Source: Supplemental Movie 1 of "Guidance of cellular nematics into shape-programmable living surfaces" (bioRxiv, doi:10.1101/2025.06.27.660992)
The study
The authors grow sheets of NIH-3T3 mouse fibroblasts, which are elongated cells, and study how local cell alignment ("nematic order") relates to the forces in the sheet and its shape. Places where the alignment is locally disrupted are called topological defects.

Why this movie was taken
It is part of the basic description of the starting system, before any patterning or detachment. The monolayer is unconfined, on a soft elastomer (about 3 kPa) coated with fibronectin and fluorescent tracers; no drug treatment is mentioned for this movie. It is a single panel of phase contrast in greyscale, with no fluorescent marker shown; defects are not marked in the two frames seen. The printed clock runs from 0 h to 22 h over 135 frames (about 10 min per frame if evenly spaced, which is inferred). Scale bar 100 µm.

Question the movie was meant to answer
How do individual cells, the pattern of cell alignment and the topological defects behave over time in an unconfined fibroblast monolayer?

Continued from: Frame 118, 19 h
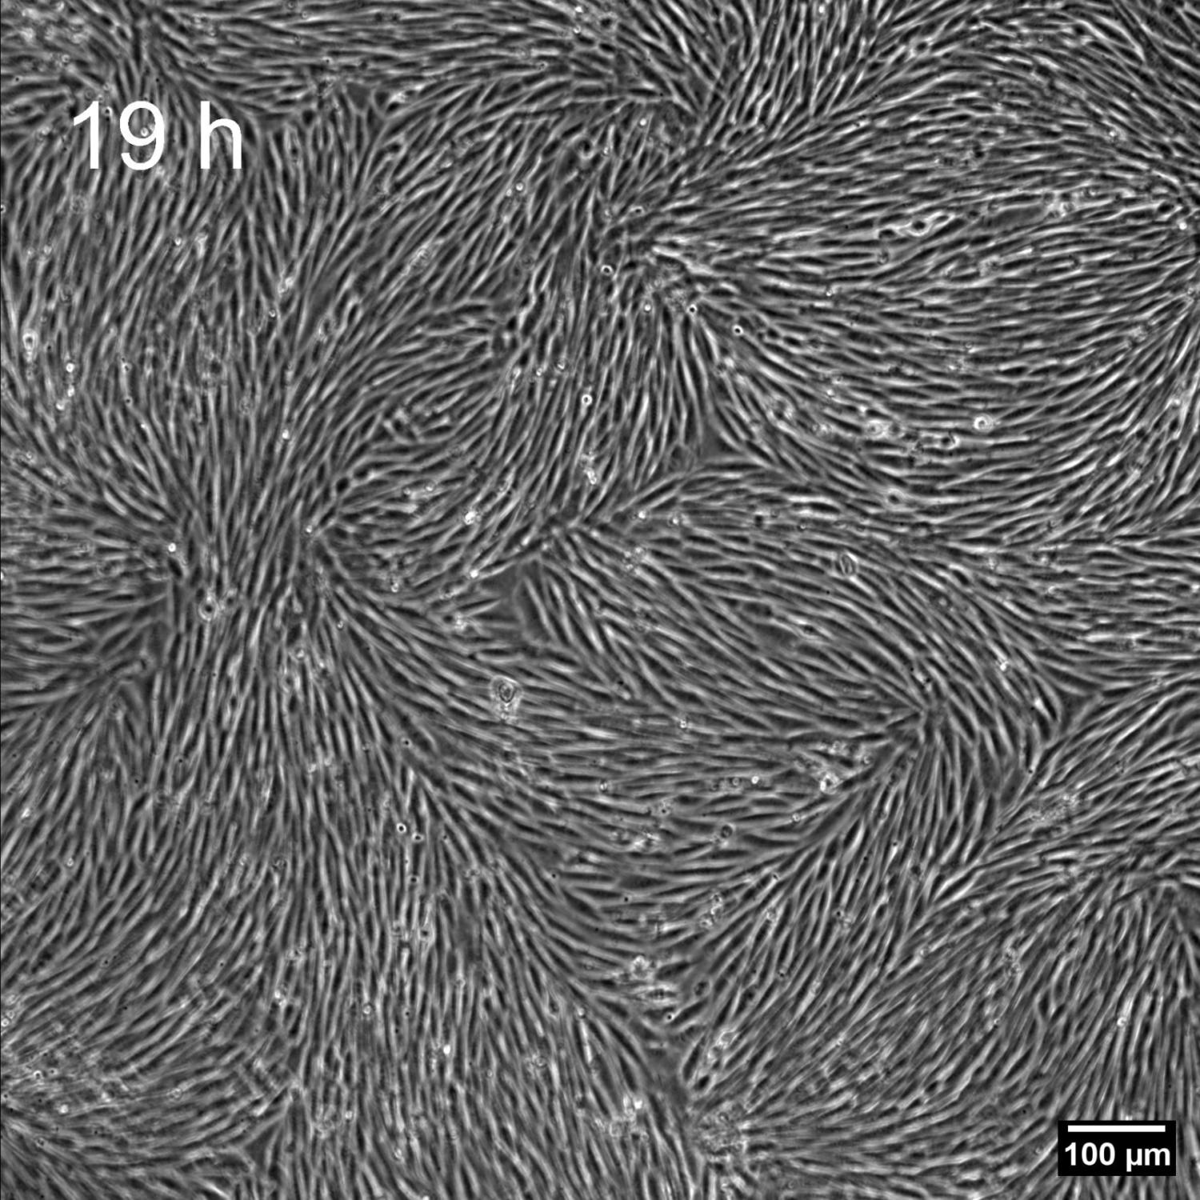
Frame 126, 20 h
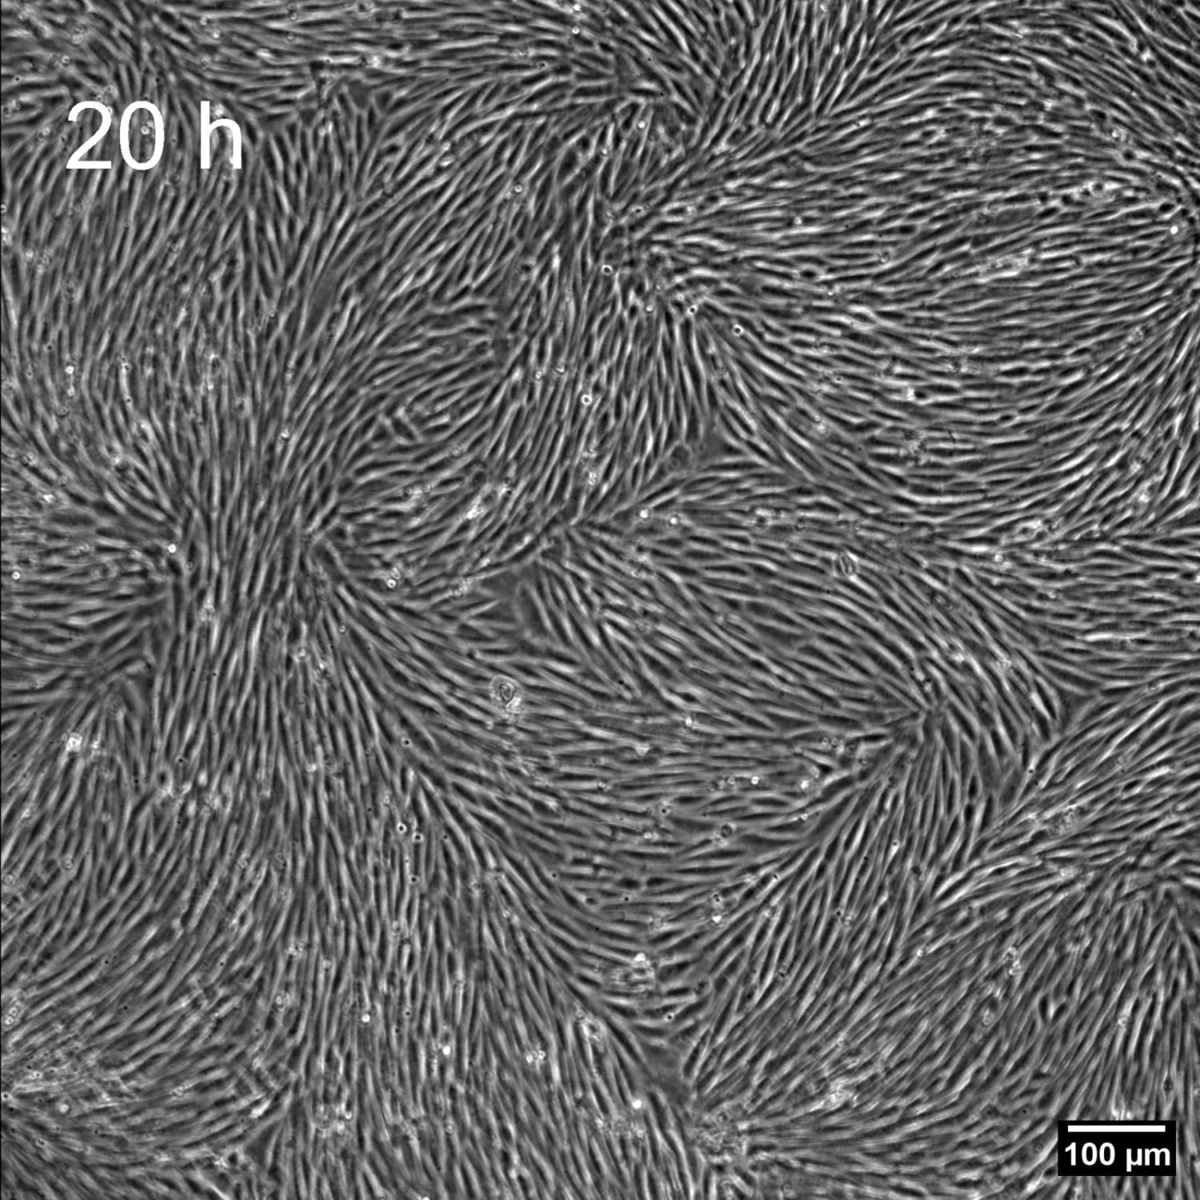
The sheet completes most of the divisions under way at 19 h and begins others, while its defects hold position. In the large domain to the right of the smaller pocket, the bright cells lengthen or separate into pairs along the local axis, then merge into spindle neighbours within about 20–30 min. A cell on the pocket's upper right flank follows, rounding up and respreading almost as fast, and another does so just below that domain.

The rounded cell in the column beside the left fan's tip ends differently. It stays a bright ring for about half an hour, then collapses into a smaller, very bright irregular body that fades to a blebbed remnant by 20 h, with no daughters spreading. Cell death fits this better than mitosis, so the sheet loses cells as well as adding them.

One bright file near the right edge also stands apart: its cells stay bright all hour beside a smooth, flat patch, so it is probably contracted or crowded, and brightness alone does not mark mitosis.

By 20 h, a bright cluster has appeared below the left fan. Both fans still abut the column and both pockets remain, so turnover continues without visible defect migration.

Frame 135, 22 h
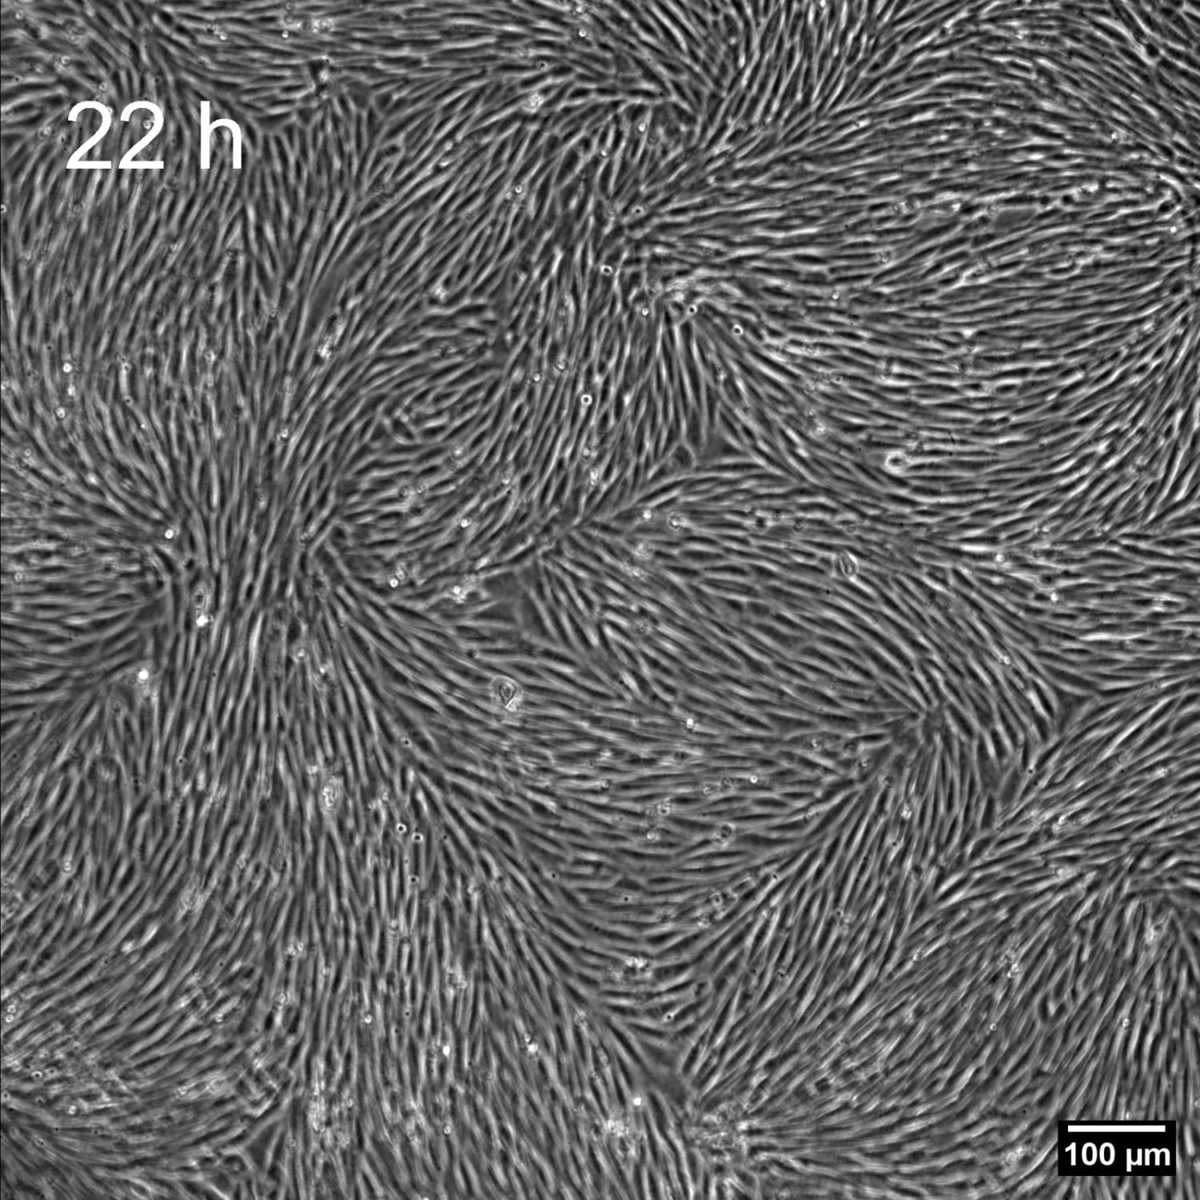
The sheet ends the movie still proliferating within an alignment pattern it has largely kept for 22 h. In the large right-hand domain, a bright cluster appears, lengthens along its neighbours and flattens within about 20 min, consistent with division, and another cell has rounded nearby by 22 h. The cluster below the left fan also disperses.

Some cells behave differently. In the column beside the left fan, the blebbed remnant condenses into a compact, very bright body that persists to the end, as expected of apoptotic debris. At the fan's lower edge, a cell rounds late and is reduced to a bright body by 22 h, its fate open. The bright file near the right edge remains beside its flat patch, supporting contraction or crowding. At the left apex of that domain, where cells converge, a curved group turns bright and stays so for at least half an hour; crowding or contraction at this comet-like core is plausible, though mitosis may contribute.

Both fans abut the column and small remnants of both pockets remain. Local motion, still mainly along the cell axis, is now about 1 µm/h, roughly half its initial value. Crowding and substrate friction probably explain the slowing; the movie measures neither.

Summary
NIH-3T3 cells form a sheet in which each spindle aligns with its neighbours, and domains on different axes meet at topological defects. Over 22 h the sheet proliferates, fills its loose ground and slows while keeping most of this pattern. Smooth, sparsely filled area falls from about 3% of the field to under 1% by 9 h and about 0.3% after 16 h; most early filling is in loose patches below and right of the centre, where a poorly ordered patch becomes a smooth curved band. Local motion, mainly along the cell axis, falls from about 2 to 1 µm/h, although rounded cells do not become rarer. Neighbouring files stay about 15–16 µm apart, so cells do not visibly slim. Many cells round up, become two-lobed and flatten along the local axis within tens of minutes, probably dividing; two in the column instead end as compact bright bodies, probably dying. The central gap shrinks about fivefold by 10 h and then stays a small remnant; a seam gap opens around 13 h and closes within the next hour. Fibroblast speed is known to drop with density (PMC10372565), and in theory substrate friction screens flow around defects (PMC8791053); both probably act here, but neither cell density nor friction is measured.

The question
The movie answers this largely. Individual cells are clearly dynamic: they shift, round up, probably divide, sometimes die, and respread throughout. Alignment is long-lived, with the main domains recognisable from 0 to 22 h, after local ordering that is most evident before 6 h. The orientation field keeps the opposed +1/2 fans, the central, smaller and right-edge −1/2 trefoils, and the comet-like +1/2 tip right of centre within tens of micrometres of where they began. They are not frozen: the fan tips separate, and the left one slides along the column in the first 3 h. No large defect is seen to annihilate. Without cell tracks or nuclei, division rate and density remain unestablished, and one field cannot show how general this is.

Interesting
1. The opposed fan tips move apart from about 155 to 200 µm, in steps: to about 175 µm by 4–6 h, slightly back by 9 h, to about 195 µm by 13 h. Field drift is only about 4 µm. File spacing in the column does not widen, so the column probably gains files. Growth of the column or repulsion between like +1/2 defects could explain this. I am fairly sure of the movement, not the cause. Track defects and nuclei with proliferation blocked.

2. Trefoil gaps shrink or close while the −1/2 defects persist: the right-edge gap is nearly gone by 13 h and does not reopen, yet three domains still meet there. A hole is thus a packing state, not the defect itself. In a companion movie of another sheet, collagenase opens tears within minutes, so such quiet sheets can still hold tension. I am moderately sure, from few sites. Combine nuclear density, membrane labelling and traction maps, with and without contractility inhibition.

3. Many daughter pairs seem to line up with their neighbours, so division may add cells without disrupting order. On patterned defects, related fibroblasts vary in density without collective inflow, and shape-dependent division was proposed instead (PMC10372565). Confidence is low to moderate, because examples were chosen by eye. Measure spindle and daughter angles and division rate against the local axis using histone and tubulin reporters, comparing domains with defect cores.

